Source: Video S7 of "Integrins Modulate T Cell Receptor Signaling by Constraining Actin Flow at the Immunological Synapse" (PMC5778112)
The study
The authors let T cells spread on surfaces coated with an antibody that stimulates the T cell receptor (anti-CD3, OKT3), with or without integrin ligands, and examine the actin network at the contact and signalling from the receptor. ICAM-1 binds the integrin LFA-1; VCAM-1 binds VLA-4.

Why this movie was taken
It is one of a set comparing ligand coatings in primary cells; this is the condition with anti-CD3 plus both ICAM-1 and VCAM-1, all immobilised on glass. The cell is a primary human CD4+ T cell blast expressing GFP–Lifeact (green, reports F-actin). Single panel, spinning disk confocal, rendered from three planes 0.25 µm apart at the coverslip. Imaging began at least 3–5 min after cells were added; frames every 1–2 s for 4 min (121 frames; no clock printed; exact interval not given). Playback 20× real time. Scale bar 10 µm.

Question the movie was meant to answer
How does the F-actin network in the contact area behave over time, where and how fast does it move, when both integrin ligands are present with anti-CD3?

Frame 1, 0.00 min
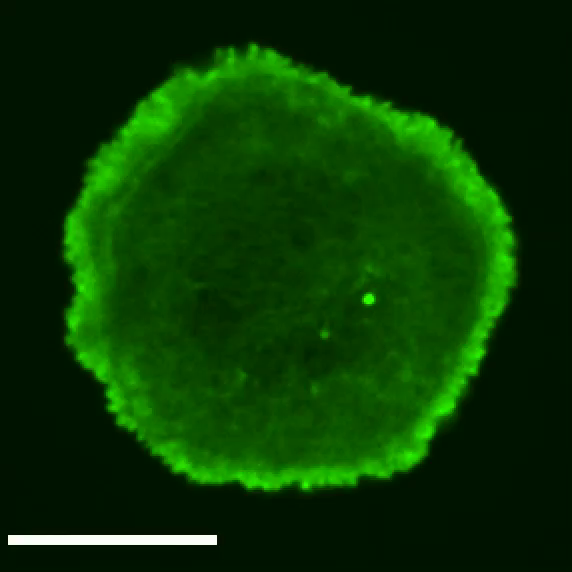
This CD4+ T cell blast has already flattened onto the coated glass and built the actin layout of a mature synapse-like contact, about 21 µm across. Immobilised anti-CD3 engages the T cell receptor, and signalling downstream of it is known to activate Arp2/3-driven branched actin assembly at the cell edge. In other T cell work, new actin pushes against the membrane there, then flows inward as retrograde flow, is bundled by myosin II into concentric arcs and is disassembled toward the centre. ICAM-1 and VCAM-1 let LFA-1 and VLA-4 couple that actin to the substrate, which could slow the flow, as a clutch would, and strengthen spreading. The movie tests how the network moves when both clutches are available.

GFP–Lifeact shows F-actin concentrated in a continuous peripheral band roughly 1–2 µm wide, the lamellipodium, around the whole perimeter. Its finely toothed edge suggests short actin ribs or spikes. Faint lines parallel to the edge, clearest inside the upper left rim, are probably arcs. The centre is actin-poor, as expected of a mature contact, with two compact foci whose nature is uncertain: perhaps actin on endosomes or small actin-rich protrusions. One still cannot show flow, so speed and direction remain open.

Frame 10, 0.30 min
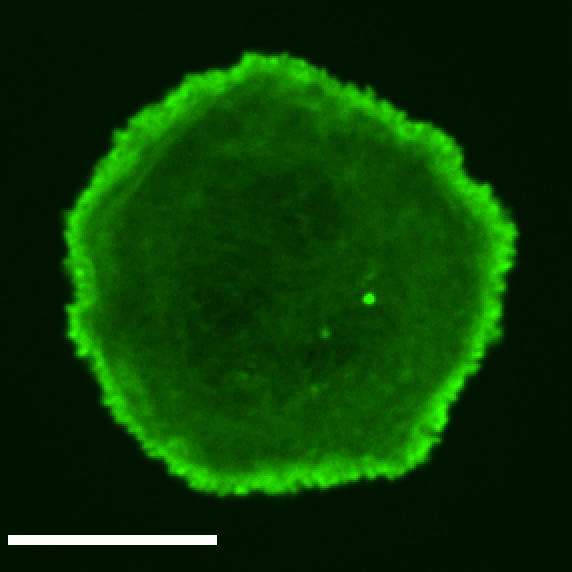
The T cell keeps its contact area nearly constant while its lamellipodium turns over, so the edge is spread but not static. Along the upper left rim, the actin band thins and the edge draws back by roughly 0.7 µm within about 6 s. It then partly refills and is broad and bright by 0.30 min. A bulge beside the gap meanwhile shifts about 2 µm along the rim toward the top of the cell by 0.20 min. Faint haze outside the withdrawn edge suggests the membrane lifted as a ruffle, so part of the apparent retraction may be loss from the imaged planes. Renewed Arp2/3-driven assembly probably rebuilds the band, while integrin anchorage behind it may limit how far the edge falls back.

Behind the recovering edge, a thin line parallel to the rim sharpens, consistent with filaments gathering into an arc. It drifts inward by about 0.5 µm before 0.30 min, roughly 40–50 nm/s if frames are 2 s apart, so slow retrograde flow is visible just behind the lamellipodium.

The two central foci stay put, which makes freely moving endosomes less likely than fixed structures, and shows they are not carried by this flow.

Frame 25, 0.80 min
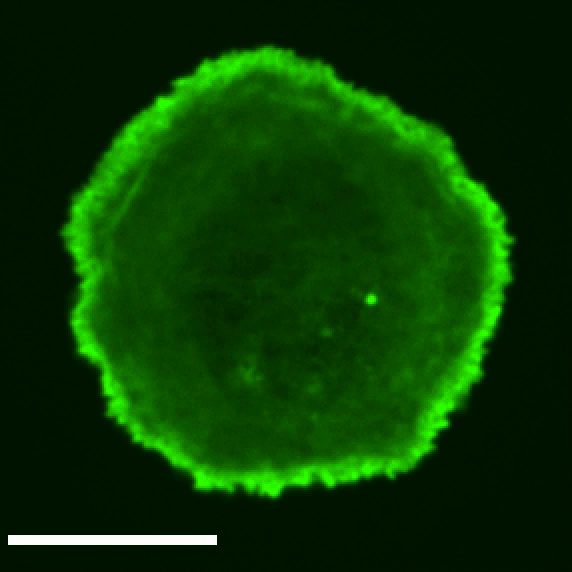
The T cell keeps assembling lamellipodial actin around its edge, while filaments behind the edge repeatedly gather into short-lived bundles that creep inward. Behind the upper left rim, the line seen at 0.30 min fades, streaks form and break up over the following seconds, and by 0.73–0.80 min a crisp arc lies about 2 µm inside the margin, separated from the lamellipodium by a dimmer strip. This supports arc formation at the back of the lamellipodium, probably by myosin II gathering filaments left as the branched network disassembles. One bundle moves about 0.7 µm inward between 0.43 and 0.70 min, and the crisp arc also moves inward from about 0.63 min, both at roughly 40–50 nm/s. Retrograde flow is therefore slow, and each bundle can be followed for less than 1 µm. Integrin coupling could cause the slowness, but one cell cannot show it.

The edge still dips and refills locally, including a notch on the left at 0.73 min, without a clear change in contact area.

In the actin-poor interior, a speckled patch brightens from about 0.4 min, indicating local actin accumulation, perhaps foci at receptor clusters or a small protrusion. The two older foci stay put, although the smaller one dims.

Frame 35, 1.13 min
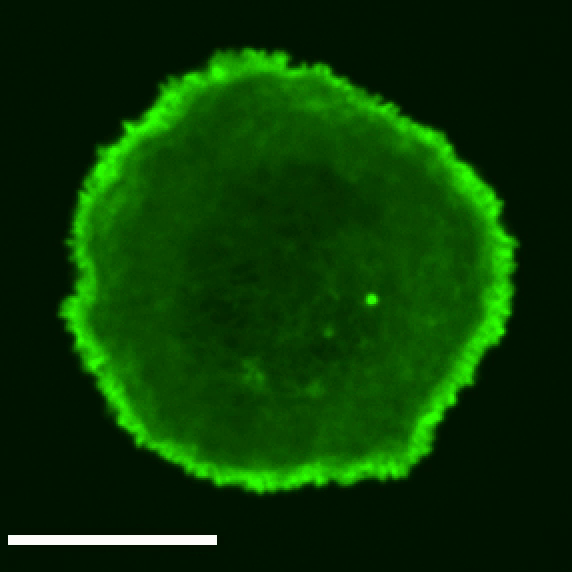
The T cell continues to lose and rebuild its lamellipodium in local bursts while holding its overall spread area. At the upper left, the actin band is thick and bulging at 0.97 min. As the bulge slides about 3 µm along the rim toward the left side by 1.10 min, a notch up to about 0.8 µm deep opens where it had been, with faint haze outside it and a curled rim by 1.07 min, then largely refills by 1.13 min. Loss and recovery within seconds fit a sideways-moving burst of assembly, or a lamellipodium that folds up or loses its hold, followed by rapid actin assembly from the flanks or the notch base. The notched segment is short, so neighbouring edge probably stays anchored, perhaps through integrins.

The arc seen at 0.80 min weakens by 0.87 min, moves about 0.3 µm farther in by 0.90 min as fine strands, and is gone by 0.97 min. These filaments therefore travel slowly inward, roughly 40–50 nm/s, and seem to disassemble or disperse within about 2.5 µm of the margin, though movement out of the imaged planes is possible. Fresh streaks lie closer to the rim at 1.13 min, suggesting bundling has restarted.

The brightest central focus and the speckled patch remain in place.

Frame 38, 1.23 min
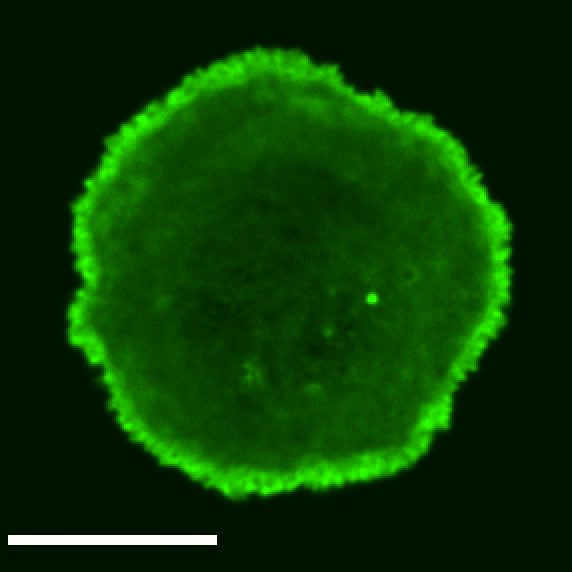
The T cell is redistributing protrusion along its rim while its overall spread area changes little. At the lower right, the lamellipodium swells by about half a micrometre from 1.17 min, and the small bulge holds nearly the same place at 1.23 min while the edge on its upper side draws back. Arp2/3-driven assembly has probably strengthened over a stretch only a couple of micrometres long as it wanes next door; a folded membrane could look similar. The bulge on the left also shifts slightly along the rim and a new notch opens at the upper right, but these changes share no consistent direction around the cell.

Behind the upper left edge, the fresh streaks blur into a faint patch without becoming a crisp arc, and show no clear inward drift over these 6 s, so bundling there remains transient. Near the stationary bright focus, a faint submicron actin ring appears by 1.23 min, perhaps around a vesicle or small membrane pit.

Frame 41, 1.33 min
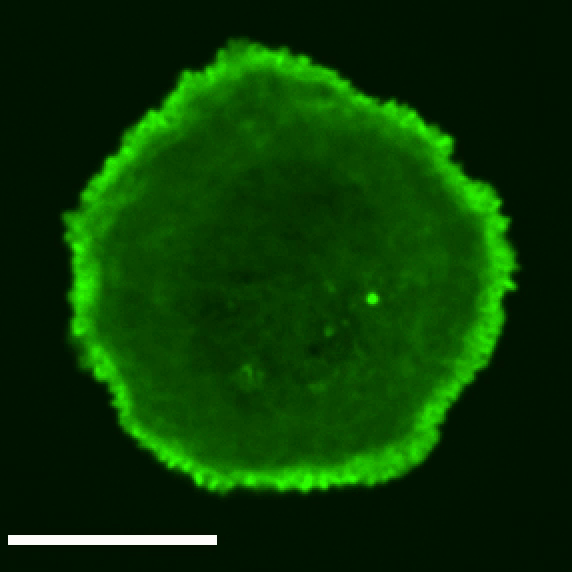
The T cell refills one stretch of lamellipodium while protrusions next to it move along the rim, so its spread area again barely changes. The notch on the left shallows at 1.27 min and is largely filled by 1.30 min, and a thick, nearly straight actin band spans it by 1.33 min. Meanwhile the bulge just below slides away from the notch and dims to haze, probably because assembly there wanes or the membrane lifts. The lower right bulge collapses by 1.27 min, and a separate swelling appears 4–5 µm farther toward the bottom of the cell. That jump fits one burst of assembly ending and another starting better than a single bulge travelling along the edge. Near the top of the cell, the rim also pushes out by about half a micrometre as a broad, hazy shoulder.

Behind the upper left edge, the faint patch resolves into streaks parallel to the rim, and thin strands form behind the upper right notch. Filaments are probably bundling where the edge has drawn back, but none can be tracked inward over these few seconds.

The small actin ring is lost by 1.30 min, a lifetime of under 10 s that favours a transient vesicle or membrane pit. The bright focus remains fixed.

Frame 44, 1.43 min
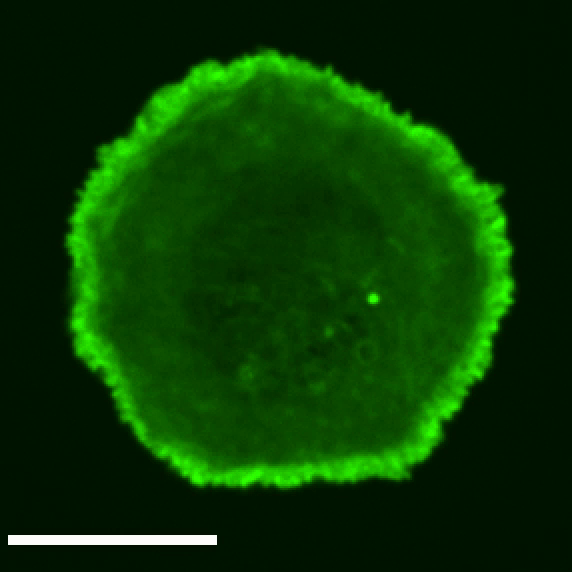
The T cell again exchanges protrusion among neighbouring stretches of lamellipodium without changing its overall spread area. Along the upper left, the actin band thickens and advances by roughly half a micrometre, while the hazy shoulder beside the cell's top draws back by nearly 1 µm. The upper right notch also largely fills. Renewed Arp2/3-driven assembly probably rebuilds the advancing stretches, balanced by local folding or loss of assembly elsewhere.

The newer lower right swelling narrows into a pointed spur by 1.37 min that stays put through 1.43 min as the edge around it reshapes, perhaps because adhesion pins the tip.

Behind the upper left rim, filaments gather into thin strands by 1.43 min as the edge pushes out, so bundling is not confined to retraction. They drift inward by only 0.1–0.2 µm, roughly 20–40 nm/s, while the rim moves the other way, so outward growth and slow retrograde flow go on together.

A second actin ring, just under 1 µm wide, appears below the fixed bright focus, supporting transient vesicle or membrane-pit events.

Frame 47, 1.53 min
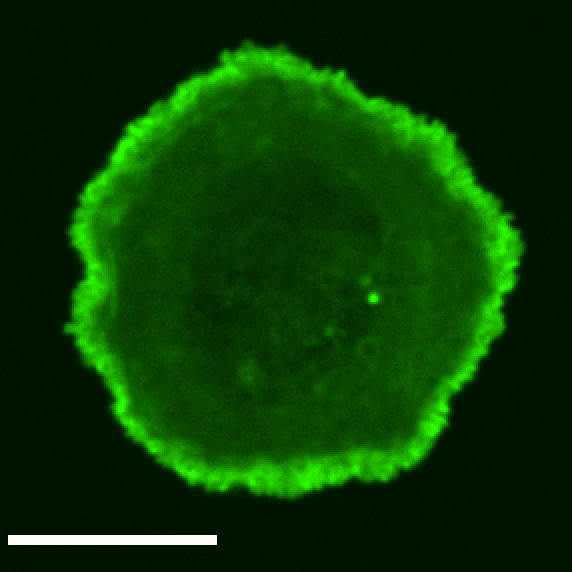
The T cell opens a new notch in its lamellipodium while pushing out elsewhere, so local protrusion and retraction still roughly balance. On the left, at the stretch refilled by 1.33 min, the edge dents from 1.47 min and has fallen back by roughly 0.6 µm by 1.53 min. A thin strand appears behind it by 1.50 min and sharpens along the notch, again suggesting that filaments bundle as the edge withdraws. The rear of the band and the strand move inward with the retreating edge by a few tenths of a micrometre, faster than the creep of earlier arcs. This could be older network compacted by retraction or gathered by myosin II.

Meanwhile the bottom band thickens and advances by about half a micrometre, as does the upper part of the right edge, probably through renewed Arp2/3-driven assembly. The lower right spur blunts by 1.50 min, so any adhesion pinning its tip was brief.

The second actin ring stays in place throughout, while a faint focus forms beside the fixed bright one by 1.50 min, showing local actin accumulation in the actin-poor centre.

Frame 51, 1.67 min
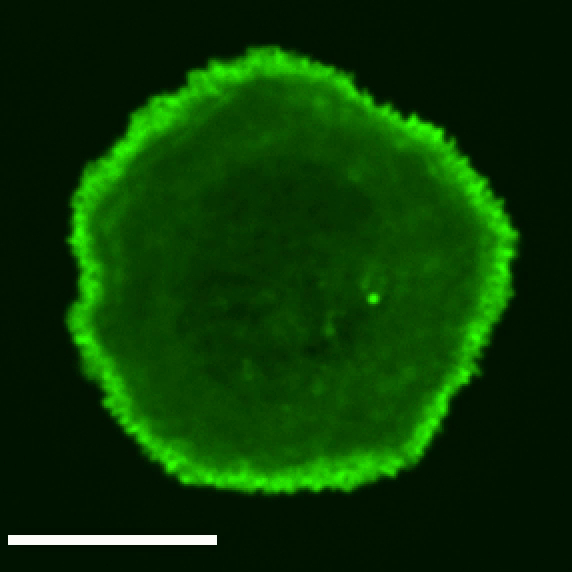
The T cell repairs its left notch and rebuilds neighbouring edge while its spread area again holds. The notch shallows between 1.60 and 1.67 min. The bulge below it extends about 2 µm along the rim away from the notch, then fades there to a faint haze, repeating the sequence seen at 1.33 min, so this stretch seems prone to repeated loss and recovery. The upper left lamellipodium thickens and advances by about half a micrometre, and the concave stretch at the upper right fills out, while the bottom band thins and flattens, perhaps as its assembly wanes.

Behind the notch, the strand creeps inward by only about 0.2 µm as the rim pushes outward, widening the gap between them. Lamellipodial actin can therefore advance without dragging the bundle forward, and the bundle's slow inward movement is consistent with a network partly held by the substrate. Strands behind the upper left rim sharpen at 1.60 min and move 0.4–0.5 µm inward at roughly 45–65 nm/s, then largely fade.

The second actin ring is gone by 1.60 min, confirming that these structures are transient, whereas the bright focus persists in place.

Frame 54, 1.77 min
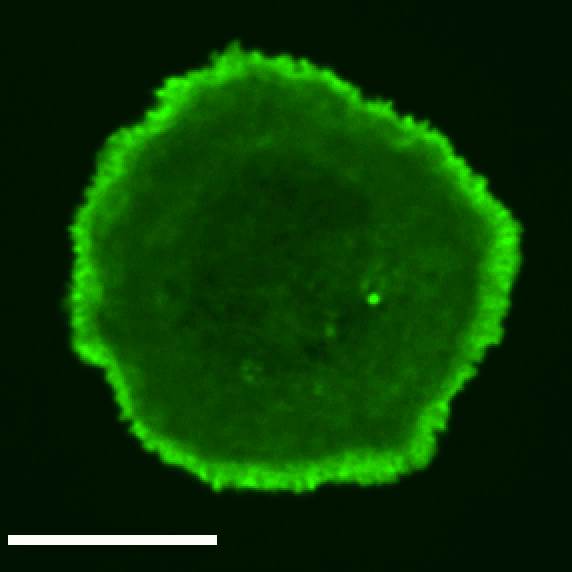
The T cell opens a new break in its upper left lamellipodium while refilling the left notch, so its spread area again changes little. The upper left band is still continuous at 1.70 min. By 1.73 min its edge has split into two bulging segments, and by 1.77 min the rim between them has fallen back by roughly half a micrometre. The flanks hold or push out, so assembly or attachment probably fails over only a few micrometres. As the left notch fills, the bulge below it sharpens into a corner farther along the rim, and the lower left edge beyond retracts by about half a micrometre. The right edge and lower right corner advance, by up to about 0.6 µm, offsetting that loss.

The strands behind the left and upper left rim blur into faint patches before any clear inward shift can be followed in these few seconds, so they probably disperse close to where slow flow had carried them. In the lower interior, a faint actin focus opens into a ring just under 1 µm wide by 1.77 min, consistent with a vesicle or membrane pit. The bright focus stays fixed.

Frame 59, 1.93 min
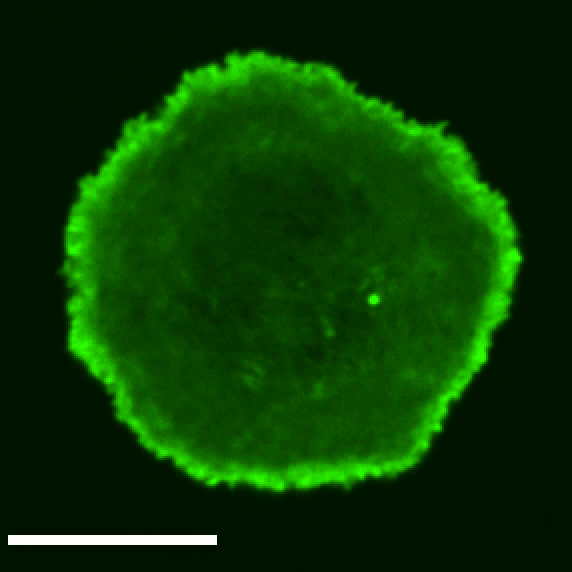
The T cell seals the break in its upper left lamellipodium by drawing in one flank and extending the other, so its spread area still changes little. By 1.80 min the upper bulge has curled into a small actin loop. It then merges into the band as a thick patch at 1.83 min, when the rim is continuous again. This looks like a ruffle folding back, with its filaments probably added to the band behind it, while Arp2/3-driven assembly fills the gap. The repair is short-lived: a new bulge and shallow step form nearby by 1.93 min.

From 1.87 min a short strand appears just inside the former patch and barely moves over its first few seconds, suggesting that the folded-back network left a bundle. Strands nearer the left side do move inward, by a few tenths of a micrometre at roughly 35–50 nm/s, so slow retrograde flow continues there.

Elsewhere, the bottom and right bands thin and the lower right corner draws back by about half a micrometre, while the upper right swells outward.

The lower interior ring breaks into short parallel streaks by 1.87 min, so it loses its form but its actin lingers. The bright focus stays fixed.

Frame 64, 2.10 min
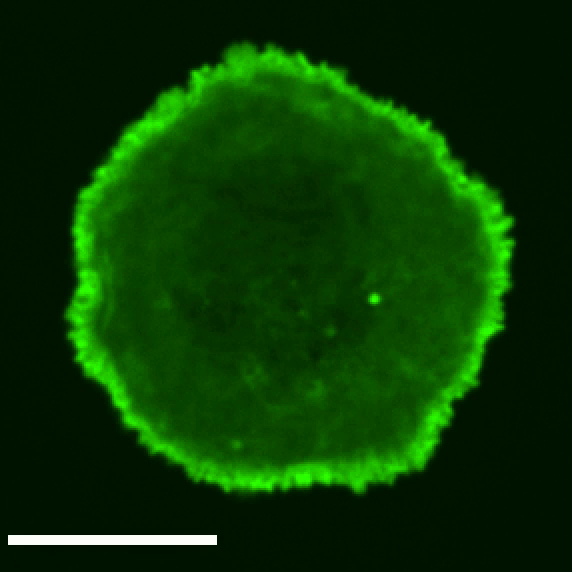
The T cell loses lamellipodium at its left and upper right and rebuilds it at the lower right, again with little net change in spread area. A left bulge first slides about 1 µm along the rim toward the top by 2.00 min. The left edge then thins and falls back by roughly 0.6 µm, forming a shallow notch by 2.03–2.10 min. This stretch has failed several times before, so its hold is probably weak. The bulge below the notch stays outside the gap, as a small new swelling starts at the notch's lower flank by 2.10 min. Behind the notch, two fine strands curve along it and drift inward by a few tenths of a micrometre, roughly 35–50 nm/s, which fits slow retrograde flow with compaction or myosin II bundling.

The lower right band widens from 2.00 min and its corner advances by about 0.6 µm, probably through renewed Arp2/3-driven assembly. As the upper right swelling collapses, a bulge persists farther along toward the right. Two smooth, rounded lobes appear at the top and upper left by 2.10 min, perhaps ruffles or small blebs.

The lower interior streaks regain a ring-like form, and a new focus appears near the bottom edge. The bright focus stays fixed.

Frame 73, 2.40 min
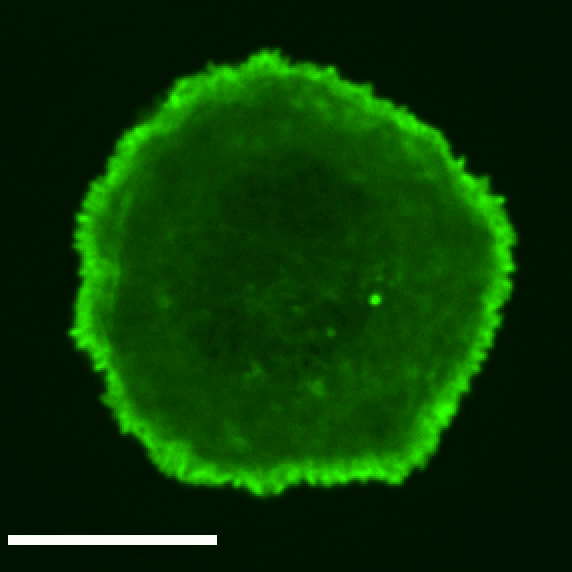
The T cell keeps its spread area while shifting lamellipodial assembly toward its lower left. The left bulge merges into a smoother edge by 2.27 min, and the rim dips shallowly again around 2.30–2.33 min. By 2.40 min the edge just below has fallen back by roughly half a micrometre, while the lower left corner has thickened and advanced by about 0.6 µm, probably through renewed Arp2/3-driven assembly. A small notch at the bottom closes within about 4 s.

The strands behind the left rim drift inward at roughly 40–50 nm/s and fade about 2.5 µm inside the margin by 2.33 min. A broader strip with fine strands then appears in the same zone by 2.40 min and also moves inward. This fits repeated bundling followed by slow retrograde flow that ends within a few micrometres, rather than streaming to the centre.

The smooth lobes at the top and upper left are gone by 2.20 min, too brief to tell ruffles from blebs. The upper left band thickens by 2.30 min, then dents by 2.40 min with haze outside, consistent with membrane lifting.

The focus near the bottom edge holds its position until 2.37 min, then disperses within about 2 s, whereas the bright central focus persists unmoved.

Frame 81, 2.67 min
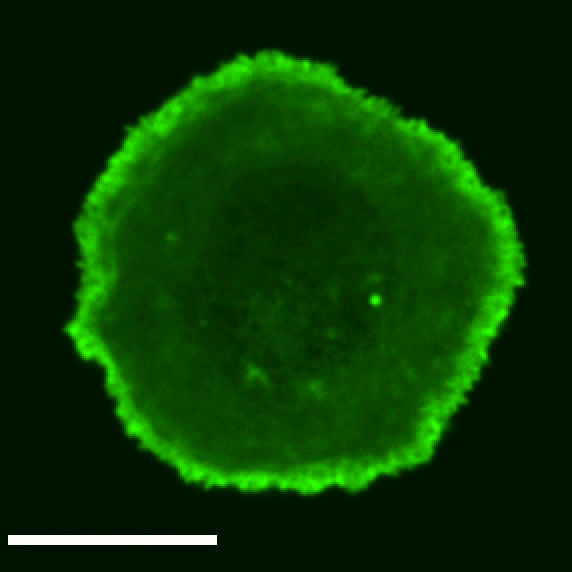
The T cell shifts protrusion to its right side while local losses elsewhere keep the spread area nearly constant. A bulge appears on the lower right flank by 2.50 min. The lamellipodium on either side then widens, and by 2.67 min the bulge has merged into a thicker band about half a micrometre farther out, probably through renewed Arp2/3-driven assembly spreading from the first site. The lower right corner rounds off, then reforms nearly 2 µm farther along toward the right. The lower left thickening seen at 2.40 min is lost as that edge draws back by about half a micrometre.

The upper left dent deepens to nearly 1 µm at 2.43 min and then refills. Strands behind the left rim drift inward before fading, and by 2.57 min new ones form farther up. These move about half a micrometre inward at roughly 35–45 nm/s, so slow flow carries the bundles while they last.

In the lower interior, lingering actin brightens into a small branched cluster by 2.63 min, suggesting local assembly or bundling. The bright focus stays fixed beneath a faint cap of actin.

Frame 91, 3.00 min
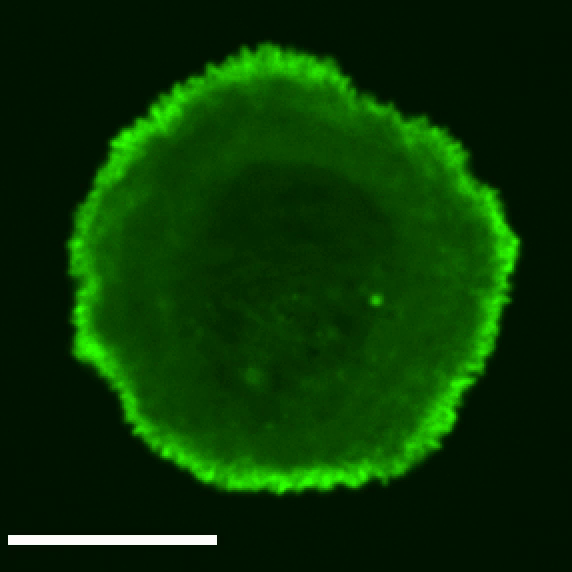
The T cell refills its left notch and pushes out its top and upper left edge, while its right and lower left edges draw back, so its spread area again changes little. On the left, the bulge below the notch slides about 1 µm along the rim away from it as the gap fills, the direction seen in the first two cycles. The actin band there is broad and loosely textured at 2.83–2.93 min, then narrows by 3.00 min. A strand behind the notch drifts inward at roughly 50 nm/s until about 2.87 min and is lost about 2.5 µm inside the margin, so filaments probably flow inward slowly and disassemble within the outer few micrometres.

At the upper left, a step opens by about 2.90 min and is refilled by 3.00 min, again fitting local failure followed by rapid actin assembly. A bulge along the bottom swells around 2.83–2.90 min and then flattens.

In the interior, the branched cluster loses its form and fades to a diffuse patch, and the small left focus is lost by 3.00 min. The bright focus stays fixed but also softens, so slight focal drift may contribute to this apparent actin loss.

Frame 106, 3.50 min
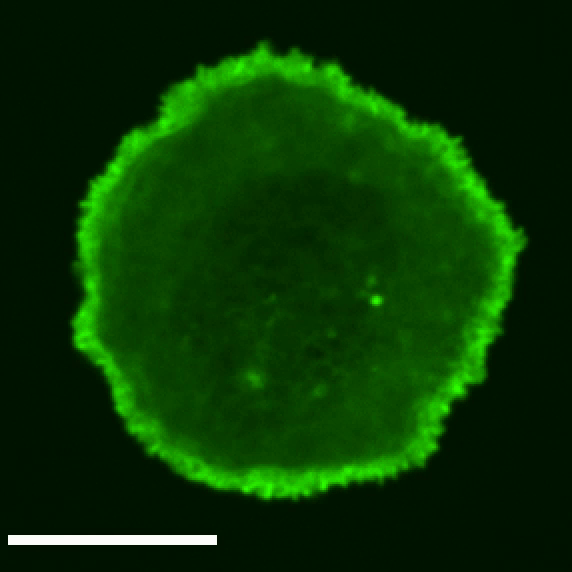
The T cell rebuilds its left lamellipodium and then loses edge at the upper left, again with little net change in spread area. A left notch present at 3.07 min is refilled by 3.27 min, leaving a broad actin band with fine strands behind it at 3.33 min. Strands in this region move slowly inward, at roughly 20–30 nm/s, and fade before reaching the darker centre. By 3.50 min the band has narrowed and a dent has reopened there.

The upper left rim, continuous at 3.40 min, has fallen back by up to about 0.8 µm by 3.47 min beside a thick bulge that holds. A smooth strand now follows the withdrawn edge and shifts inward with it, consistent with compaction of the network or myosin II bundling. At the lower right, the corner shifts toward the bottom while a bulge forms higher on the flank.

Inside, the bright focus sharpens without moving, and the lower focus brightens. The smooth-edged central dark disc, clearest until 3.17 min, blurs meanwhile, supporting focal drift. It is probably partly the nucleus excluding Lifeact, so the centre's darkness may not all be actin clearance.

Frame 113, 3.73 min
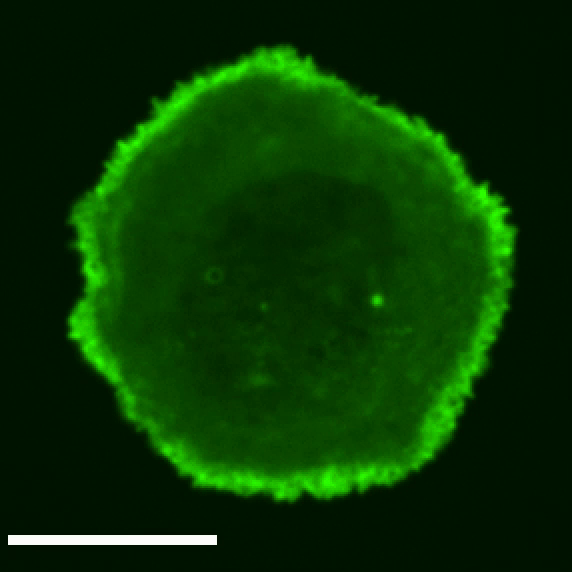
The T cell fills the concave lower right stretch of its lamellipodium while smoothing its upper left edge, so its spread area still changes little. The lower end of the flank bulge slides about 1 µm toward the corner by 3.57 min, then blends into the rim. From 3.70 min the band just above the corner is thick, and the edge there stands about 0.6 µm beyond its 3.50 min position. This fits assembly spreading sideways, then renewed Arp2/3-driven growth. The adjoining bottom edge also advances by nearly half a micrometre, whereas the lower left edge draws back by about as much and becomes concave, offsetting the gain.

The upper left bulge flattens into a narrow, straight band by 3.73 min. On the left, the dent persists between two bulges, and fine strands lie behind the upper one, creeping inward at only about 20 nm/s.

Inside, an actin ring about 0.8 µm wide appears by 3.57 min and stays put for about 10 s, as the lower focus fades. The dark disc regains its smooth edge while the bright focus stays sharp, so the nucleus shifting in height may contribute alongside focal drift.

